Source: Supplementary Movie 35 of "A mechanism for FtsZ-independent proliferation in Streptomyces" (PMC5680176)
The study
Streptomyces are bacteria that form branching filaments (hyphae). The authors compare wild type with an ftsZ-null mutant and ask what happens to cells after mechanical or enzymatic (lysozyme) damage. Small pieces of hyphae, typically 5-10 µm, are loaded into a CellASIC ONIX microfluidic chamber, supplied with flowing medium at about 32 °C, and followed by time-lapse microscopy with a 100x objective.

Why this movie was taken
It belongs to the series following individual fragments for about 12 h after loading; this one is from the wild-type (ATCC10712) set, which serves as comparison for the mutant. It is a single greyscale panel that looks like phase contrast (cells dark on a grey background), with no fluorescent marker visible. The exact medium (probably TSB) and frame interval for this movie are not confirmed; the methods give 5-15 min between images. No clock or scale bar is visible in the first and last frames. The large round dark object is not identified by the paper.

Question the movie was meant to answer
What does a wild-type hyphal fragment do over time in the chamber, and where on the fragment do any changes occur?

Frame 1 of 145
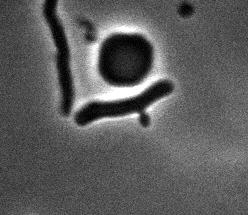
Streptomyces venezuelae grows as filaments whose cytoplasm is enclosed by a peptidoglycan wall under turgor. From other work, new wall is inserted mainly at hyphal tips, where DivIVA-based polarisomes recruit the synthesis machinery; the older lateral wall stays largely inert until a new polarisome forms there and starts a branch. FtsZ builds the occasional cross-walls that divide wild-type hyphae into compartments, so damage to one compartment need not empty its neighbours. Shearing tests this arrangement: a fragment may have lost its tips, and must keep a sealed, living compartment and establish a growth site to regrow.

Here a short fragment lies beside the end of a longer hypha that continues out of view. Both are evenly phase-dark, which suggests they have kept dense cytoplasm rather than lysing into pale ghosts, though darkness alone does not prove viability. No cross-walls can be resolved, so the number of compartments is unknown. A narrow stub on the fragment's flank could be a young branch or attached debris; only elongation would decide. The large round body is almost certainly a support post of the chamber and not a cell: posts of the same size and shape recur, widely spaced, in other movies of this study. It matters here as a fixed obstacle that a regrowing tip may meet. Growth cannot yet be judged.

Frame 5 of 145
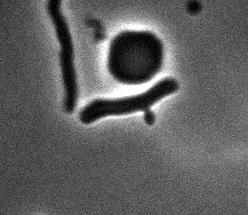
The fragment has not yet resumed visible growth. Both its ends, and the end of the neighbouring hypha, keep their shape, and the stub and the filament widths do not change. If the 145 frames span about 12 h, roughly 20 min has passed, long enough for an active tip to have advanced several hyphal widths at the roughly 14 µm per hour reported for S. lividans in rich medium (PMC6262040). The fragment is therefore probably in a lag after shearing, perhaps repairing a cut end or assembling a new polarisome, neither of which can be seen here. Steady darkness argues against a major leak of cytoplasm.

The flank stub travels with the fragment, so it is probably attached, but it does not lengthen and its identity stays open. The fragment and its neighbour shift together relative to the chamber post by about a third of a hyphal width, while the small nearby specks move largely with the post. The hyphae are therefore held loosely and settle in the flow, and this displacement is not growth.

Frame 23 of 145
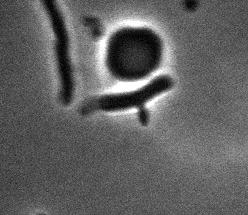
One end compartment of the fragment has lost its contents while the rest survives. Between frames 6 and 7, a single interval of about 5 min if the movie spans 12 h, the end next to the neighbouring hypha turns from fully phase-dark to a pale, slightly narrower ghost and then stays pale. This is probably lysis: a wall breach or failed repair releases cytoplasm and turgor, leaving a mostly empty wall sleeve. What triggered it is not visible.

The boundary with the dark remainder is sharp from the first pale frame and stays fixed for over an hour. The simplest explanation is a pre-existing cross-wall, so that the fragment had at least two compartments; resealing within that one interval is less likely but cannot be excluded. Septation, which requires FtsZ in Streptomyces, would explain how damage was contained here, although the septum itself is unresolved.

The surviving compartment then begins to grow at its flank. The stub keeps its length until about frame 13, then lengthens steadily, adding about a quarter by frame 23. Its fixed base and the lag before extension favour a young branch over debris, probably one whose tip has just restarted wall synthesis. The compartment's far end does not clearly extend.

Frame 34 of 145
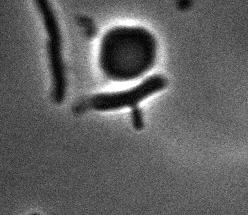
The surviving compartment continues to grow through its side branch and not through its ends. The flank stub lengthens gradually, by about a quarter over this interval and at an even pace, while its base stays at the same place on the parent wall. Debris would not elongate steadily from a fixed attachment, so the branch reading is now clearly stronger. It implies a turgid compartment that is making wall, most likely through a polarisome at the stub's tip, although no landmark shows where along it the wall is inserted. The outer end is also becoming slightly broader than the base, by roughly a quarter, so wall insertion at the tip may already be less tightly confined than in a normal hypha.

Growth is still slow: only about a third of a hyphal width in roughly 55 min, if the movie spans 12 h. The branch may still be establishing its tip machinery, or a small compartment may have limited resources to supply it.

The emptied end stays pale and its boundary holds, so the presumed cross-wall still seals the living side. The compartment's far end and the neighbouring hypha's end show no clear extension; the common shift of everything is stage drift.

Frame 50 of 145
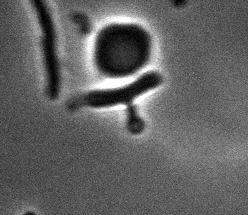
The side branch keeps advancing slowly while its tip swells into a bulb. The widening is gradual: the outer end is slightly knobbed by frame 42, round by frame 46, and more than twice the shaft's width by frame 50, while the shaft stays narrow. The end of the branch moves outward at about the same pace as before throughout. Continued advance with progressive widening suggests that the tip is still making wall but over too broad an area, as if its polarisome had lost focus. In other work, excess DivIVA gives swollen, hyperbranched tips (PMC13432765). Passive inflation of a weak or missing patch of wall by turgor is the alternative, and phase contrast cannot show whether the bulb has a complete wall.

The bulb's interior is clearly paler than the parent once recording resumes at frame 46 after two blank frames, probably because its cytoplasm is more dilute, yet the distinct rim and continuing enlargement argue against lysis. The parent compartment stays dark and does not visibly collapse, so any loss into the bulb is small so far. Its far end, the emptied sleeve and the neighbouring hypha's end show no clear growth.

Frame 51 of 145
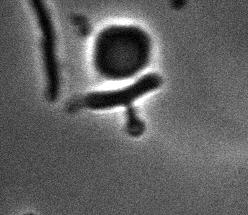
The branch is still enlarging its swollen tip. The bulb gains a little area over this single interval, about 5 min if the movie spans 12 h, continuing the slow, steady expansion of the preceding frames, while the shaft and the neck where it meets the bulb keep their width. The swelling therefore remains confined to the tip, and the older shaft wall is probably stiff enough to resist turgor.

The bulb's pale interior is marginally darker, which could be the start of filling with denser cytoplasm, but one interval is too short to be sure. The bulb keeps a distinct outline and has neither burst nor detached, so whatever encloses it, membrane alone or thin wall, is still containing the pressure. The parent compartment remains dark and unshrunken, which argues against rapid drainage through the branch. Its far end, the emptied sleeve and the neighbouring hypha's end show no growth beyond the shared stage drift.

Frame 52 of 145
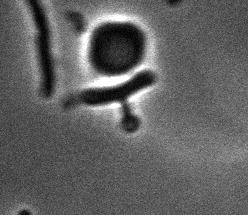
The branch tip remains a contained, swollen bulb, with almost no growth over this interval. Once the shared stage drift is discounted, the bulb keeps nearly the same width and distance from the parent hypha, its interior is no paler, and the shaft still meets it at a distinct neck.

Growth at this tip is slow enough that a single interval barely registers, so a pause cannot be told from continued gradual enlargement. A membrane blister driven only by turgor might be expected to expand fast or burst; a slow, contained bulb fits a tip whose enlargement is limited by wall synthesis at least as well, though it does not prove it. The bulb's continuous dark rim and the dense, unshrunken parent compartment show no sign of rupture or major drainage. The emptied sleeve stays pale, consistent with the presumed cross-wall still sealing off the surviving compartment.

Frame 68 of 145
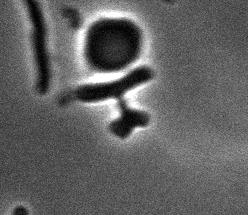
The bulb at the branch tip has stopped expanding as a sphere and is now growing out in several directions, like a swollen germinating spore putting out germ tubes. It becomes angular by frame 57, one lobe projects toward the parent's far end by frame 60, and further lobes, one of them broader, are distinct by frame 68. Its overall span roughly doubles in about 80 min, if the movie spans 12 h.

A purely membrane-bound sphere would tend to stay round, so the steadily growing lobes suggest local wall synthesis, probably at new polarisomes, although wall-less cells can also deform irregularly. Passive inflation of a weak patch may have helped start the bulb but does not readily explain its present shape.

The bulb's pale interior darkens steadily from about frame 53 and by frame 57 is as dark as the parent, consistent with thicker or denser cytoplasm. The parent shows no clear shrinkage, so new biomass is probably being made, not merely transferred. The shaft remains narrow, and the emptied sleeve stays pale.

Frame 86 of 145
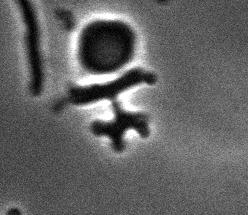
The fragment is now re-establishing polar growth at several sites. The lobes of the swollen branch have drawn out into blunt arms slightly narrower than the parent hypha. One extends back toward the emptied sleeve and another away from the parent, while the third bends away from it, perhaps because a new tip formed on its flank. Sustained, near-uniform width favours walled tips, probably each with its own polarisome, and weakens the wall-less alternative.

The parent's far end, silent until now, begins to taper at about frames 72 to 75 and carries a narrower, angled outgrowth by frame 83. New wall is therefore probably being laid down there too. Two further sites are hinted at: a small shoulder beside the sealed boundary from frame 83, and a slight bump on the flank facing the chamber post by about frame 86. Both are too small to be sure.

Each clear extension is under one hyphal width in about 90 min, if the movie spans 12 h, so growth is slow but shared among many tips. The parent stays dense, the sleeve empty, and the neighbouring hypha's end shows no extension.

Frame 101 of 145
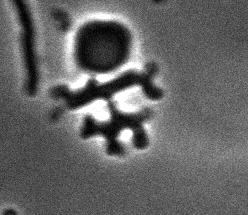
The surviving compartment is multiplying its growth sites while its existing tips lengthen modestly. The shoulder beside the sealed boundary becomes a definite side branch by about frame 93, confirming that tentative site; it reaches roughly one hyphal width by frame 101. The bump on the flank facing the chamber post also proves real and enlarges steadily. At the far end the angled outgrowth bends and lengthens by a little over one hyphal width, about twice its earlier pace, and a second outgrowth leaves the bend by frame 96.

The arms of the swollen branch are also dividing: the one toward the sleeve broadens into a fork, and the bent one gains a fainter projection at its elbow. Such branching close behind tips fits daughter polarisomes splitting off the parent one, the main source of new branches in S. coelicolor (PMC3297577). Raised activity of the kinase AfsK, which in Streptomyces disassembles the apical polarisome into several daughters (PMC13432765), is one possible cause, but nothing here reports it. The two sites on the parent's old wall lie away from any growing tip, so they more likely used dormant or newly formed polarisomes.

The parent tilts slightly, perhaps pushed by its new branches, but stays dense. The neighbouring hypha's end shows no clear extension.

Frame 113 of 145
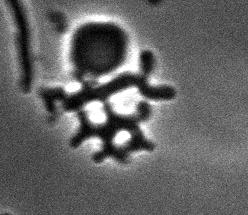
The regrowing compartment keeps splitting its tips while its branches lengthen. The arm pointing away from the parent forks by about frame 105. The bent arm broadens into a wedge, then draws out a pointed tip by frames 109 to 113, and the projection at its elbow becomes a definite branch growing toward the parent. The branch beside the sealed boundary also broadens and forks by about frames 111 to 113, with one prong turned toward the pale sleeve and the other toward the neighbouring hypha. Two tips emerging from one blunt end suggest that a polarisome has split, or that a daughter formed beside it.

At the far end, the angled outgrowth extends by roughly one hyphal width in about an hour, if the movie spans 12 h, holding the pace it had reached by the previous interval. Its near-parental width suggests that organised tip growth is returning; the second outgrowth there also lengthens and darkens.

Space is becoming limiting. One prong of the sleeve-side fork reaches the parent by about frame 113, probably touching or overlapping it rather than fusing. The bump facing the chamber post reaches its edge, though the post's halo obscures its tip. The neighbouring hypha's end still does not extend.

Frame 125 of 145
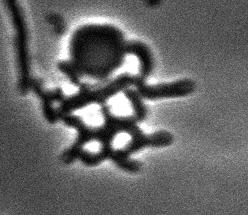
The regrowing compartment has shifted from making tips to lengthening the ones it has. The straight far-end branch advances steadily by about one and a half hyphal widths in roughly an hour, if the movie spans 12 h, faster than before. The bent arm's pointed tip extends similarly and becomes rounded and broader. Stable direction and width suggest that these polarisomes are now better focused, and enough new wall and cytoplasm is being made to supply many tips.

Other tips curve into a tangle. The second far-end branch arches to the chamber post by about frame 121, having bent before contact, so deflection alone cannot explain its curve. The opposing bump probably runs along or under the edge of the post, since a tip emerges past it from about frame 121.

Beside the sealed boundary, one prong grows over the emptied sleeve, which can no longer be made out after about frame 118, so the old wall is no barrier to the living side. The other prong meets the neighbouring hypha by frames 123 to 125; that hypha's own end has not advanced, so the prong closed the gap. The elbow branch and several arms also meet the parent or each other. These contacts are probably touching or overlap; fusion cannot be judged.

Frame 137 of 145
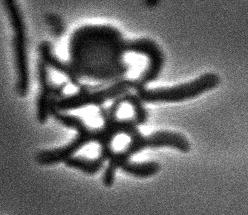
The regrowing compartment is now dominated by sustained tip growth, and its crowded branches push on their surroundings. The straight far-end branch advances about two hyphal widths in roughly an hour, if the movie spans 12 h. The sleeve-side prong gains a similar length, and a new narrow branch emerges from the base of the swollen branch's outer arms by frame 131.

The prong beside the sealed boundary breaks contact with the neighbouring hypha between frames 131 and 133 and straightens abruptly, which argues against fusion there. It had probably been bent under growth pressure and slipped free. It then lengthens to meet the tip emerging past the round body. The arched branch bows outward while its tip stays at that body, as expected if growth continues behind a blocked tip and the filament buckles.

Beside the parent, a process now runs along its flank, probably deflected by it. The parent's middle looks greyer, perhaps because branches lifted it out of focus; dilution cannot be excluded. The neighbouring hypha's end still shows no clear extension.

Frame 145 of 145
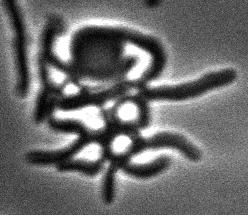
The surviving compartment ends the movie as a small, compact mycelium whose free tips are still extending. The straight far-end branch, the bent arm and the narrow branch from the swollen branch's base each gain about one hyphal width in roughly 40 min, if the movie spans 12 h. Steady extension at near-constant widths supports walled, polarisome-driven growth at several tips at once.

Obstacles steer these tips rather than stop them. Beside the sealed boundary, the filament where two branches met lengthens past that meeting point, though which tip advances is unclear. The arched branch now lies along the round body's outer edge, so its blocked end has probably slid or grown past it. A small projection enlarging inside the arch could be a tip emerging from beneath the body.

The inner sleeve-side prong separates from the parent's flank, which argues against fusion there. The parent remains intact and its middle grows no greyer. The neighbouring hypha's end never visibly regrew, so survival alone did not ensure regrowth, if it was alive.

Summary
Streptomyces hyphae are turgid, walled filaments. In other work they extend at tips where polarisomes direct wall synthesis, while FtsZ-dependent cross-walls isolate compartments. Times assume 145 frames span about 12 h.

One end of the fragment emptied within a single interval at about 30 min (frames 6-7), probably by lysis. The rest stayed dense behind a stable boundary, presumably a cross-wall. After a lag, the flank stub lengthened slowly from about 1.2 h (frame 15). Its tip gradually widened as it advanced and was a round, pale bulb by about 3.8 h (frame 46). From about 4.7 h (frame 57) the bulb darkened and put out lobes, which became arms. The parent's far end began an outgrowth at about 6 h (frames 72-75), and branches beside the boundary and facing the chamber post were first hinted at by about 7 h (frames 83-86). Tips then forked, and from about 9 h elongation came to dominate. By 12 h the compartment had built a compact mycelium, with branches buckling or bending around obstacles. Its visible area grew about fivefold after frame 55, doubling roughly every 3 h. Probably many new polarisomes were made before individual tips grew efficiently.

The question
The movie answers this partly. It shows clearly what this one fragment did: it lost one end compartment, survived in the other and regrew by branching (frames 1, 7, 34, 68, 113 and 145). Growth began at the flank stub, then appeared at the far end, beside the sealed boundary and on the flank facing the post. The emptied sleeve showed no growth of its own before a branch covered it near frame 118, and the neighbouring hypha's end never visibly extended.

The movie does not show the cross-wall, the polarisomes, the cause of lysis or whether the bulb was walled. The round body is almost certainly a chamber post, matching those in other movies of the study, and acted only as an obstacle. One fragment cannot establish typical wild-type behaviour, and the frame interval is unconfirmed.

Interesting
1. The first branch swelled at its tip, without slowing its advance, before making several arms (frames 34-68). Wall synthesis may have lost its focus and then re-formed at several polarisomes; excess DivIVA gives swollen, hyperbranched tips in other work (PMC13432765). A wall-deficient interval is less likely. The swelling is certain, the mechanism a guess. Imaging DivIVA-GFP, a fluorescent D-amino acid and a membrane dye together would test it.

2. A branch formed beside the emptied compartment (shoulder from frame 83, definite by frame 93). In S. coelicolor most branches come from foci shed by extending tips (PMC3297577), but this site lies on old wall away from any growing tip. The curved pole made by the cross-wall may recruit DivIVA, a dormant focus may have woken, or the site may be chance. I am confident of the location but not of the link. Laser-ablating single compartments in DivIVA-GFP hyphae and mapping branch sites against undamaged septa would test it.

3. Many closely spaced tips preceded faster elongation (frames 86-137); the straight far-end tip roughly quadrupled its speed between frames 68-86 and 125-137. Damage might disperse polarisomes through AfsK, or tips may simply speed up as the biomass feeding them increases, which the steady rise in area makes plausible. I am fairly sure of the sequence, unsure of the cause. Branch spacing and tip speed could be compared in an afsK mutant and in undamaged germlings of similar biomass.

